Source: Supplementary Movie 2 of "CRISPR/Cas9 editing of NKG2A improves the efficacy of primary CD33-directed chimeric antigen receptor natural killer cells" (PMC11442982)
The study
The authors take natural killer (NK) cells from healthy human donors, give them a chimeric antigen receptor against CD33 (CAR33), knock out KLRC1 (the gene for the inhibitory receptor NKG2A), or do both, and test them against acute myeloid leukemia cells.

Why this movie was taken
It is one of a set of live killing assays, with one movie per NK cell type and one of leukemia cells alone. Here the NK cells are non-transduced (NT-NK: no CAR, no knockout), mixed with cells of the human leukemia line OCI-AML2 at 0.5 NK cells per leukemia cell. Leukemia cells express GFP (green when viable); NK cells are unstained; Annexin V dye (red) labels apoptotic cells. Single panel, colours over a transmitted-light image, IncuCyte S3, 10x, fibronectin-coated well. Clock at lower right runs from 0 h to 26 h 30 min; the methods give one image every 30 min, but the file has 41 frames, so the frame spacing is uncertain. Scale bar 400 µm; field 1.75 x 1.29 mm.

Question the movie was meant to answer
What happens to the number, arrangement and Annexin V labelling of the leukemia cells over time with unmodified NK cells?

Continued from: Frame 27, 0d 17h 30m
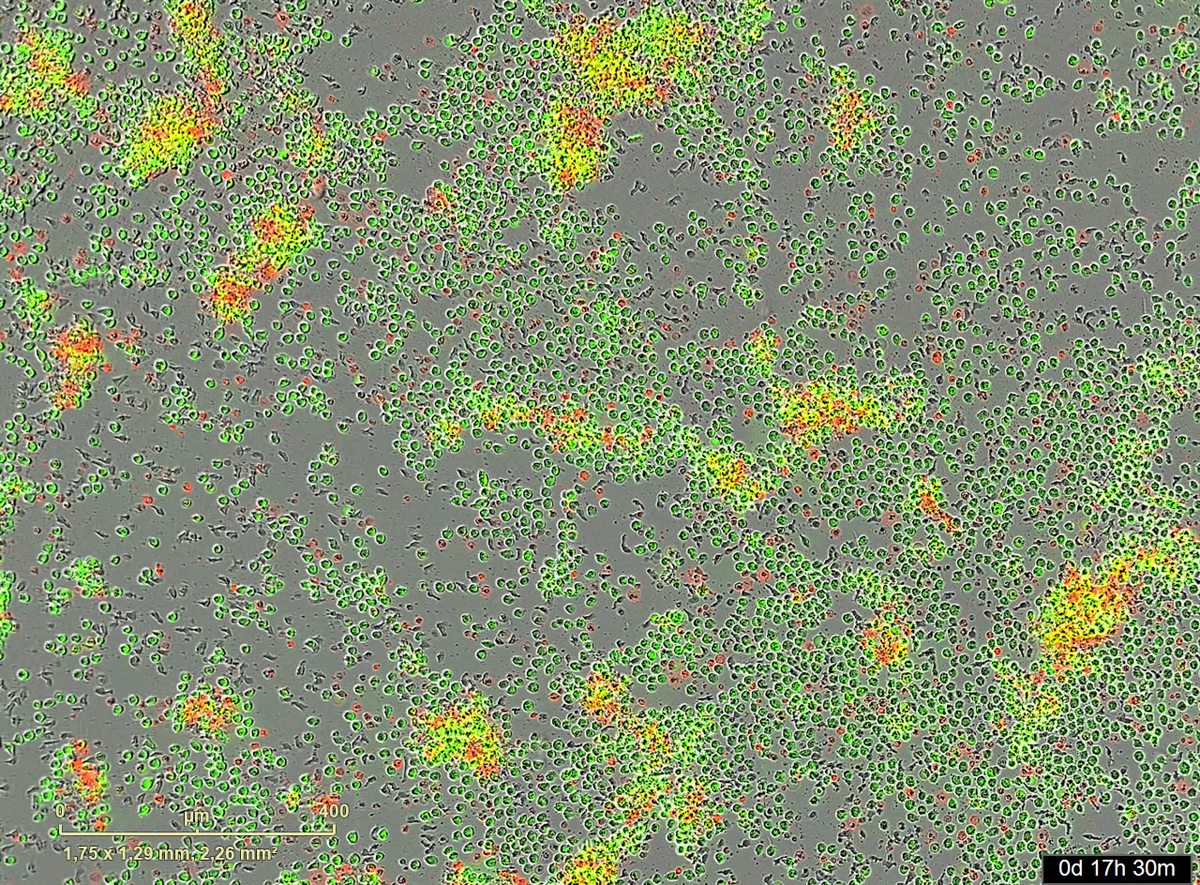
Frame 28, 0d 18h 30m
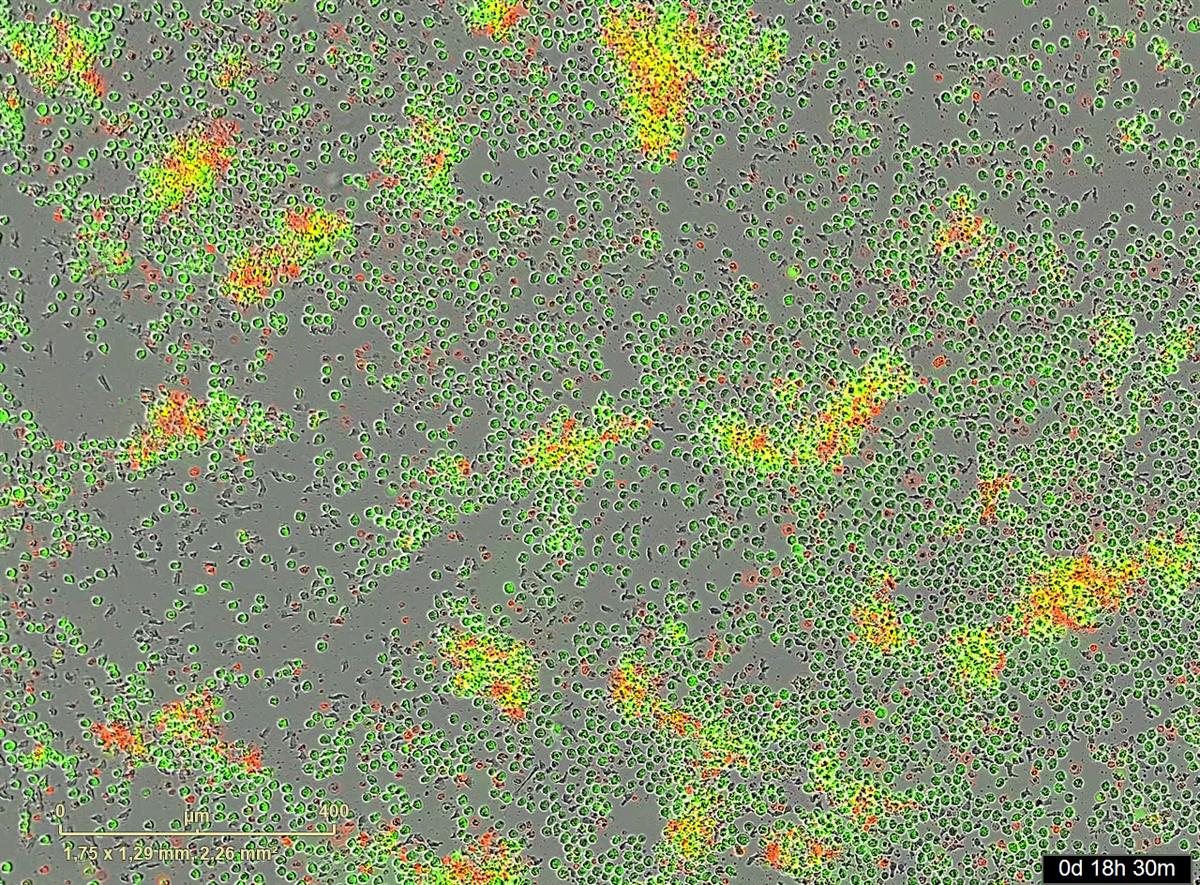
The leukemia aggregates are still moving and exchanging partners, and their viable cells persist. The dying core nearest the left edge travels roughly 155 µm inward within the hour, and viable cells now trail from it on both sides. Most other cores shift less, and a two-lobed one nearby stays in place and keeps its shape. Such uneven movement fits traction by NK cells bound to individual clumps; loose leukemia cells kept without NK cells do not move in this way, which argues against medium movement.

The ground this core vacates has also lost most of its elongated, presumably NK, cells, which probably crawled away with it or were carried along.

The pair above the centre has compacted into one wedge, and the centre-right pair has rejoined. A small, mostly GFP-positive clump now sits beside the large lower-right core. Viable leukemia cells also spread over formerly sparse ground in the upper centre and right, whereas Annexin V-positive singles remain scattered. Unmodified NK cells therefore still show no net clearance, although movement across the field edges limits any measure of growth.

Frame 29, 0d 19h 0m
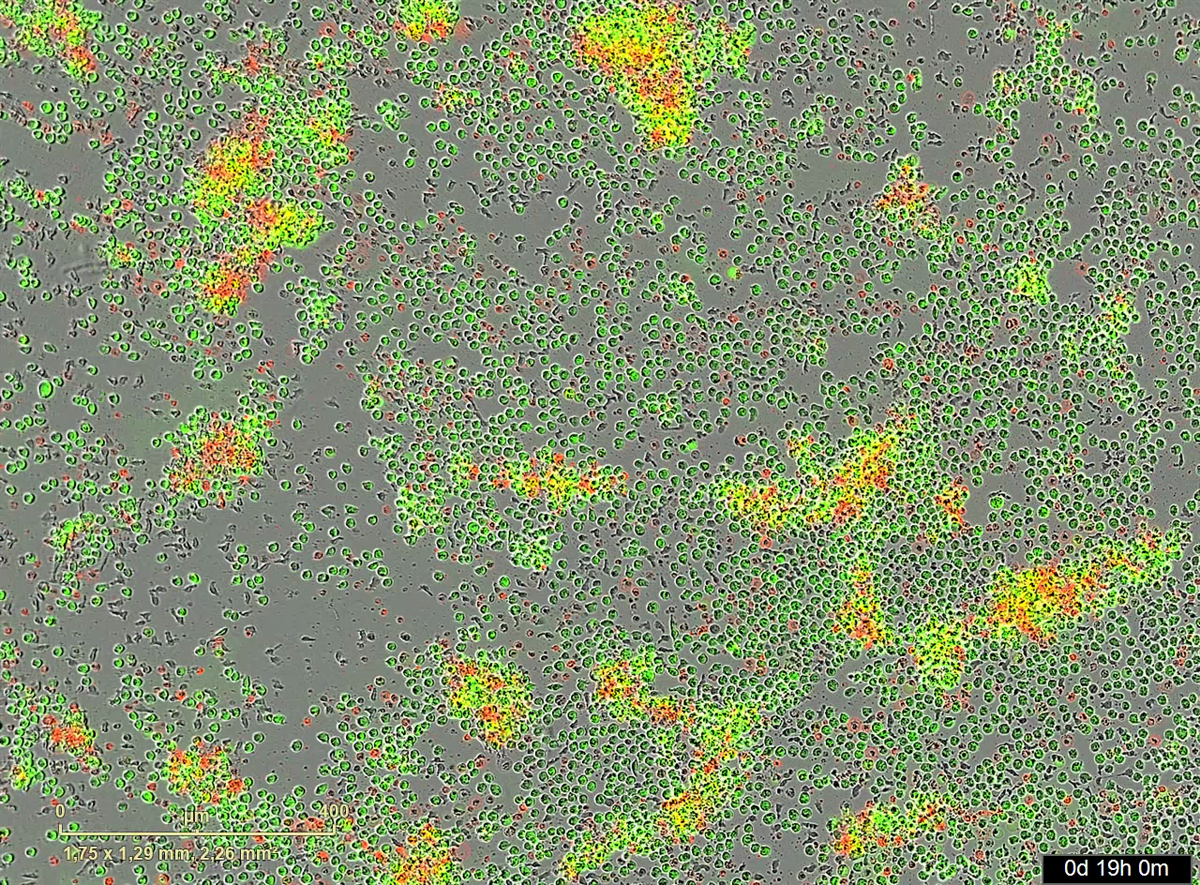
The leukemia cells are drawing together locally again, without visible depletion. Toward the upper left, the single dying core moves about 85 µm inward and meets its two-lobed neighbour, which barely shifts. A mostly GFP-positive clump, probably displaced from nearby, abuts them. Cores on the right also move individually, by roughly 10 to 95 µm and in different directions. Neighbours behaving so differently suggest that each clump is pulled by its own bound NK cells rather than carried by a shared current.

The left core has moved on by a further 95 µm or so, and its trailing viable cells have tightened into a fringe around it. The bare ground beside it now holds GFP-positive singles and a few elongated, presumably NK, cells, so its emptiness was temporary and does not record killing. The two lower-left cores have separated.

Annexin V-positive cells remain concentrated in the cores and scattered through the carpets, with no new front of death despite the extra contact.

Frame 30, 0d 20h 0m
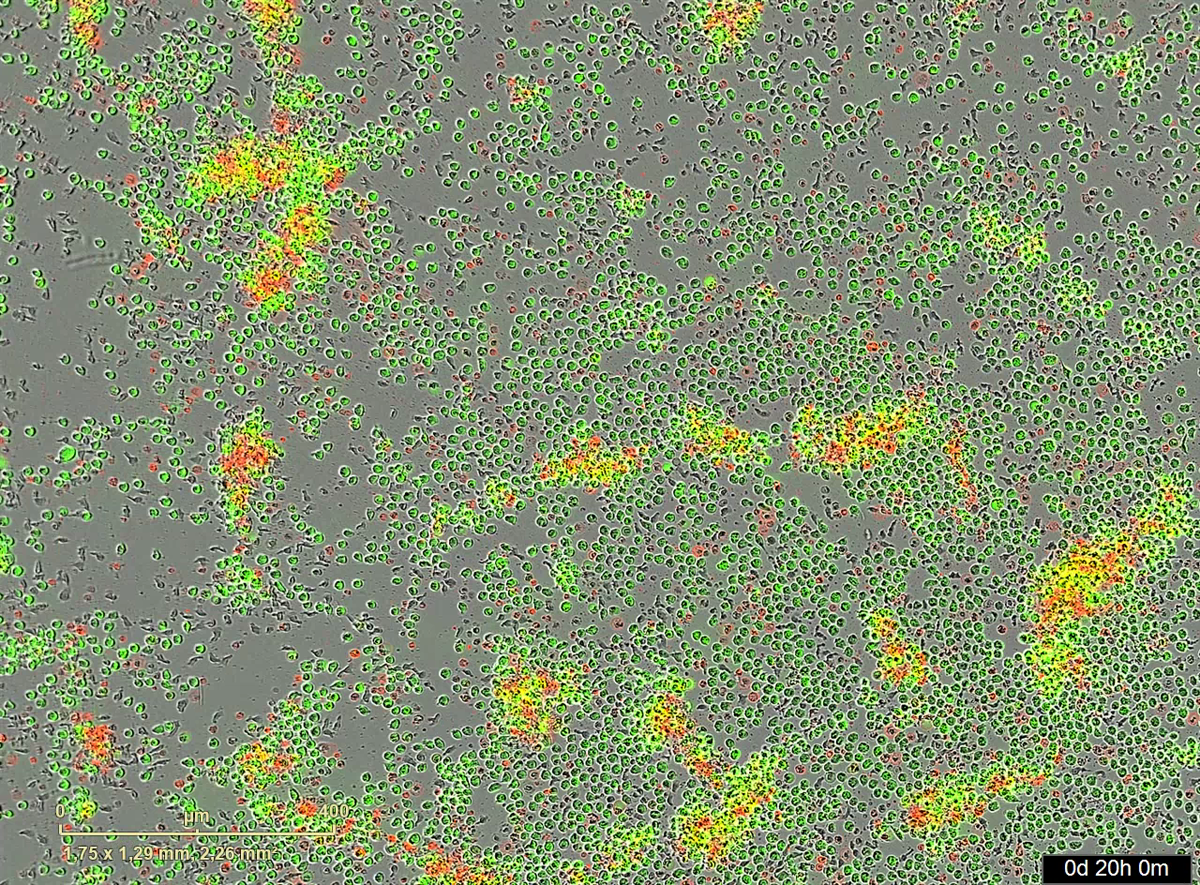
The viable leukemia cells still form a dense carpet across the centre and lower right, with no clear net clearance. Where the arch at the centre right has split into two cores, a gap opens beneath it, holding elongated, presumably NK, cells but few Annexin V-positive ones. A gap farther down the carpet has filled within the same hour, so both record cell displacement better than killing or rapid division.

The dying cores are also being deformed: a small Annexin V-rich core is drawn into a thin strand, suggesting its sticky cells stretch under traction, probably from NK cells, before separating. The mostly GFP-positive clump beside the large right-hand core now appears fused to its lower end. The upper-central wedge has largely left, probably carried beyond the upper edge, so its disappearance is not evidence of clearance.

Pale Annexin V-positive cells remain scattered among viable neighbours, consistent with sporadic NK killing or spontaneous death.

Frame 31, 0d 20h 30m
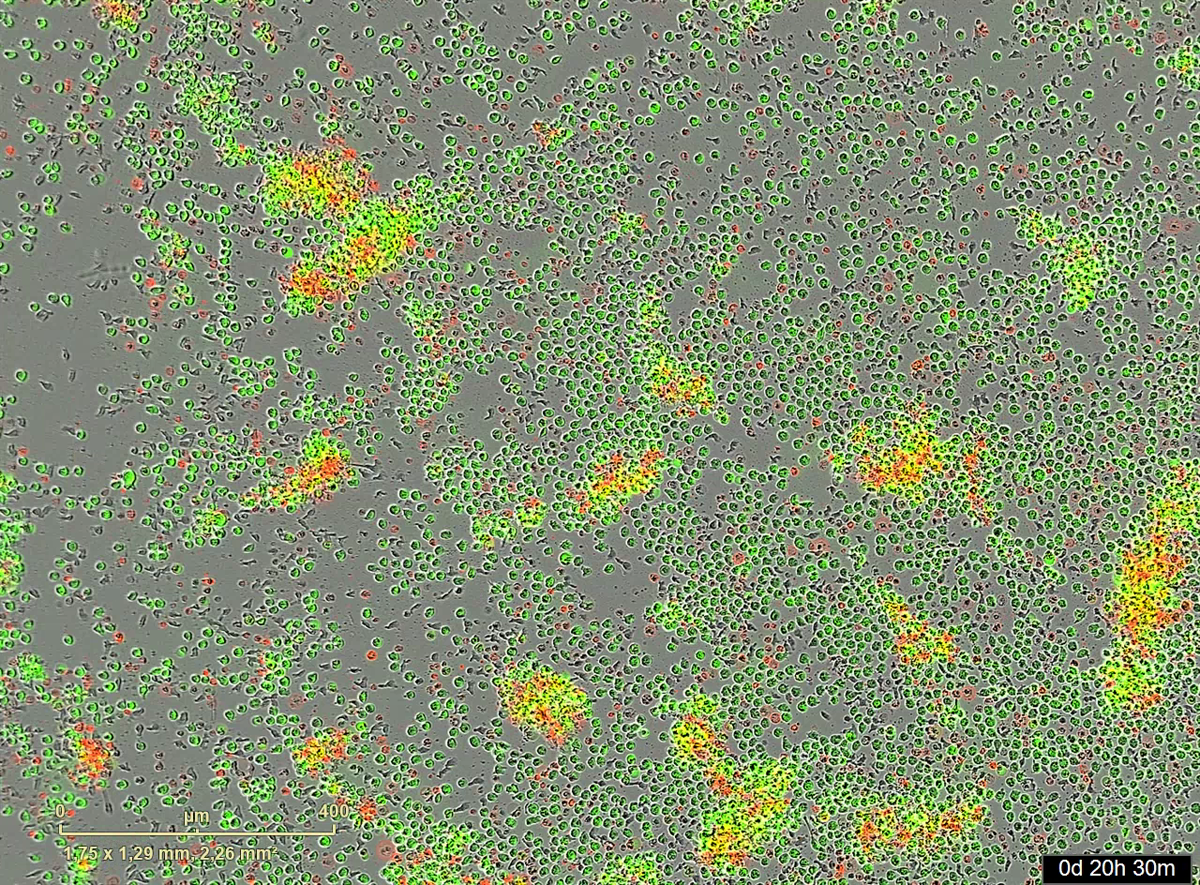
The leukemia aggregates are being moved and turned as coherent units while the viable population persists. In the upper left, the joined cores shift roughly 80 µm toward the centre, and the core below them moves about 75 µm the same way, swinging from upright to oblique. The large right-hand core also shifts in that direction. However, the central fragment of the former arch moves about 120 µm away from its right-hand partner, the lowest-right core travels the opposite way, and two cores near the centre hardly move. Each clump thus follows its own path, as expected if bound NK cells pull on it. The fastest clumps outrun the average of about 1.7 µm per minute reported for single human NK cells (PMC4170134), so recoil of stretched, cohesive cells may add to crawling.

The widening gap between the former arch's fragments contains few Annexin V-positive cells, again suggesting displacement. Viable cells meanwhile occupy formerly sparse ground in the upper centre. The thin dying strand remains intact, so stretching has not yet led to separation. Annexin V-positive singles stay scattered, giving no sign of a burst of killing.

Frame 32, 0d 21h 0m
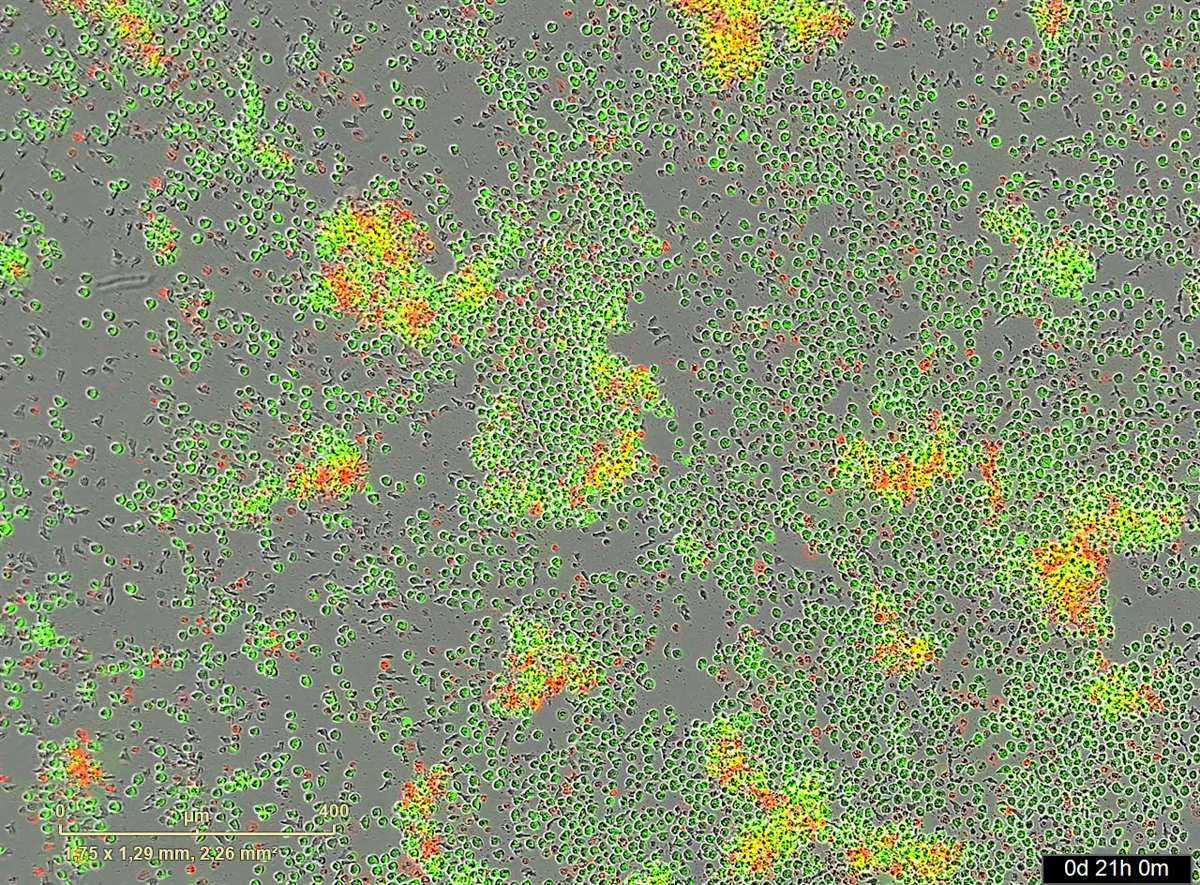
The viable leukemia cells are being packed together between converging dying aggregates, while death does not visibly spread into them. In the upper left, the joined cores travel another 75 µm or so toward the centre and fold into a compact mass with a small Annexin V-positive clump beside it. The central cores shift about 60–110 µm the opposite way. Between them, GFP-positive, Annexin V-negative cells tighten into a nearly continuous sheet, too fast for division. Behind the central cores, a bare patch opens, holding a few elongated, presumably NK, cells but little Annexin V, again indicating displacement. NK cells bound in the clumps and crawling toward one another, with cohesion between cells, probably explain this convergence; without NK cells, leukemia cells do not converge in this way.

The large right-hand core bends and sheds its lower end, so that fusion was temporary. An Annexin V-rich mass reappears at the upper edge, probably the departed wedge returning, which supports transport rather than clearance. Dense contact still produces only scattered Annexin V-positive cells within the sheet.

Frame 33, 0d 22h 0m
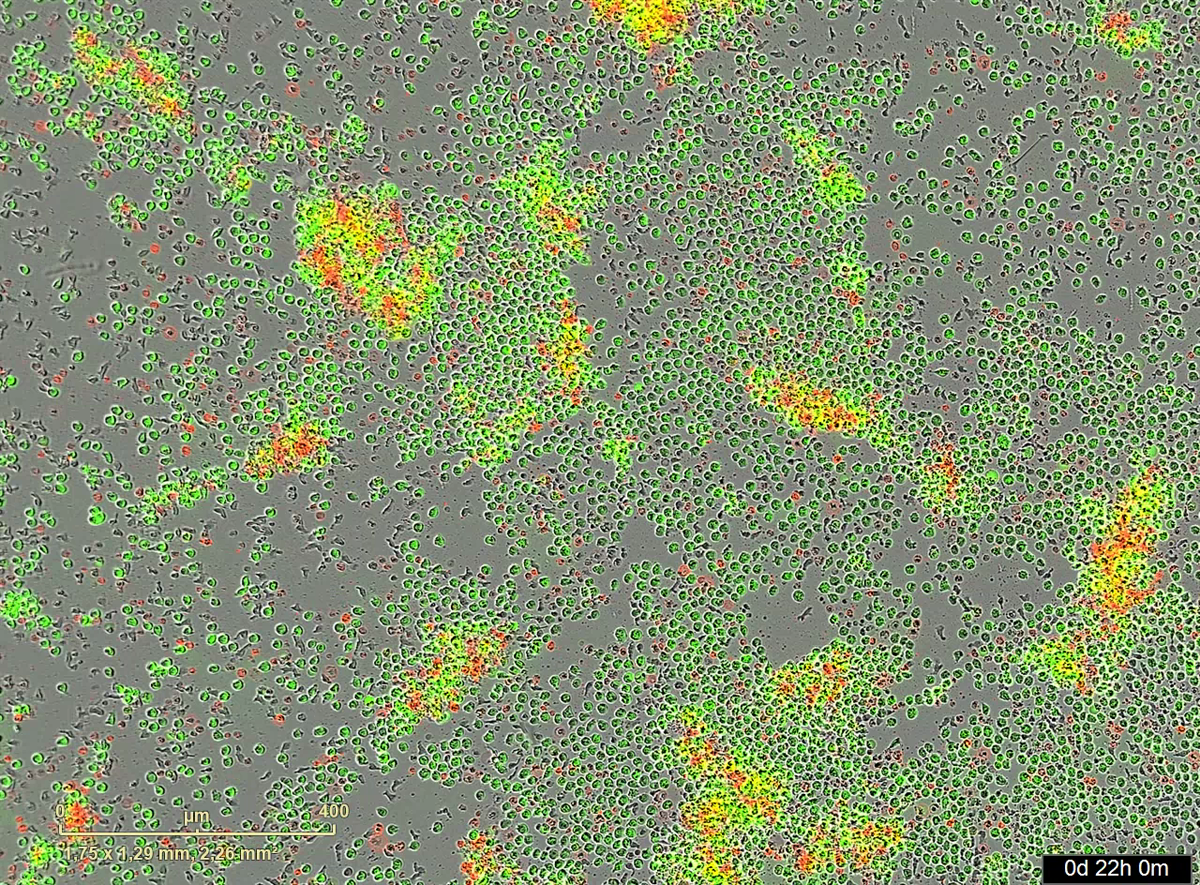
The leukemia population is still being rearranged rather than depleted, and its dying cores change shape without breaking down. Several centre-right and lower cores travel roughly 60–110 µm toward the left, while the large upper-left core and the one below it move about 40 µm the other way, so the groups keep converging. Neighbouring clumps moving in opposite directions fit NK traction better than a common current.

The thin dying strand has not pulled apart. It has shortened into a compact clump with a fringe of GFP-positive cells, linked by a narrow bridge to the neighbouring core. This corrects my suggestion at 20 h that stretching precedes separation: these cells apparently cohere well enough to recoil or be gathered again. The bent right-hand core has straightened, and its shed piece touches it once more.

Viable cells pack more densely across the upper centre, while new gaps open near the right-hand core. These gaps hold elongated, presumably NK, cells but few Annexin V-positive ones, as expected for displacement. Annexin V-positive singles stay scattered, so any NK killing still produces no visible net clearance.

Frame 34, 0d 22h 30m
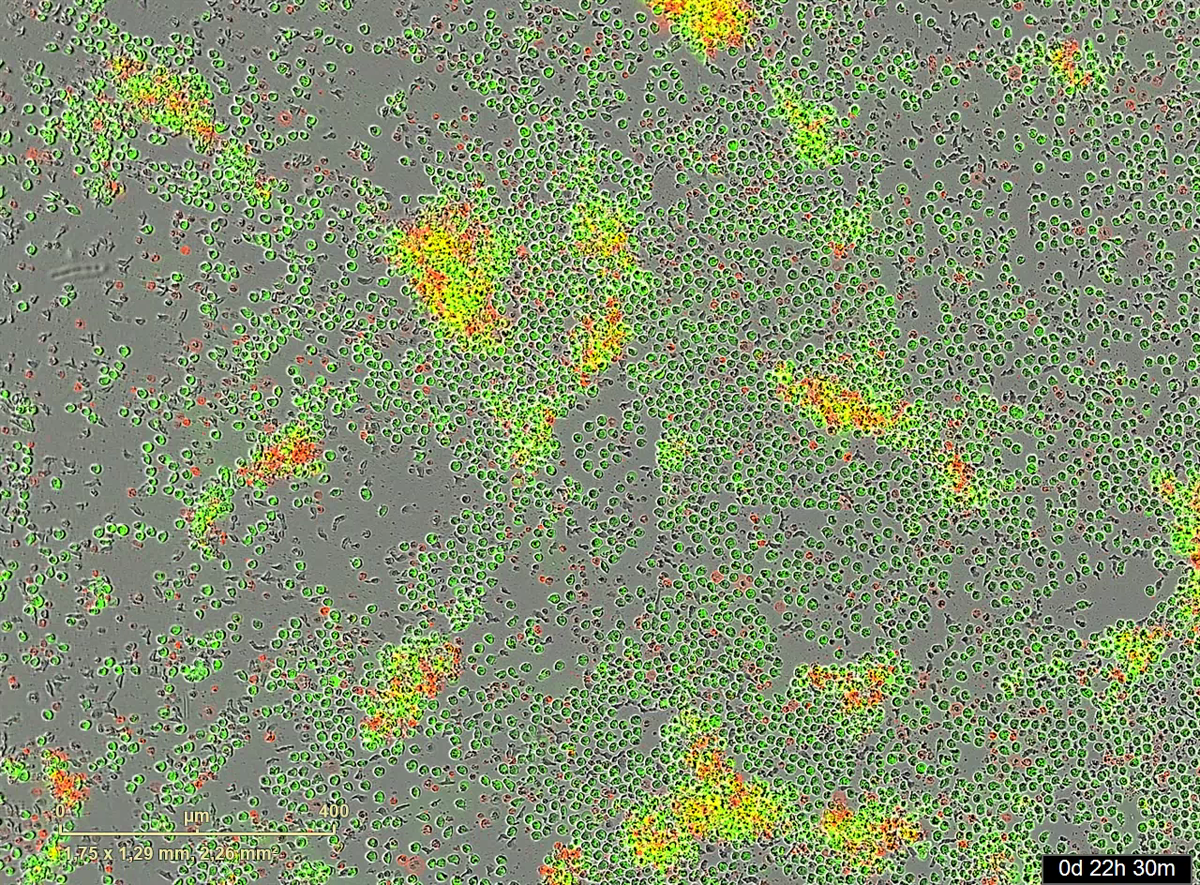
The dying cores keep moving as loosely held units, and the viable leukemia population persists around them. The large upper-left core now moves roughly 115 µm toward the centre, faster than in the previous hour, and narrows into a denser wedge.

The central cores shift the same way by less, so the viable sheet between them is compressed, while Annexin V-positive cells stay sparse within it. The ground the large core leaves holds many GFP-positive, Annexin V-negative singles and elongated, presumably NK, cells, so its departure records transport rather than clearance.

Most centre-right cores reverse their earlier movement by about 35–50 µm, and the large right-hand core is partly leaving the field. The lower-left core instead moves about 70 µm the opposite way. Such reversals and opposed paths suggest shifting pulls from NK cells on different sides of each clump rather than directed migration of the whole group. Contact under compression produces no visible burst of killing.

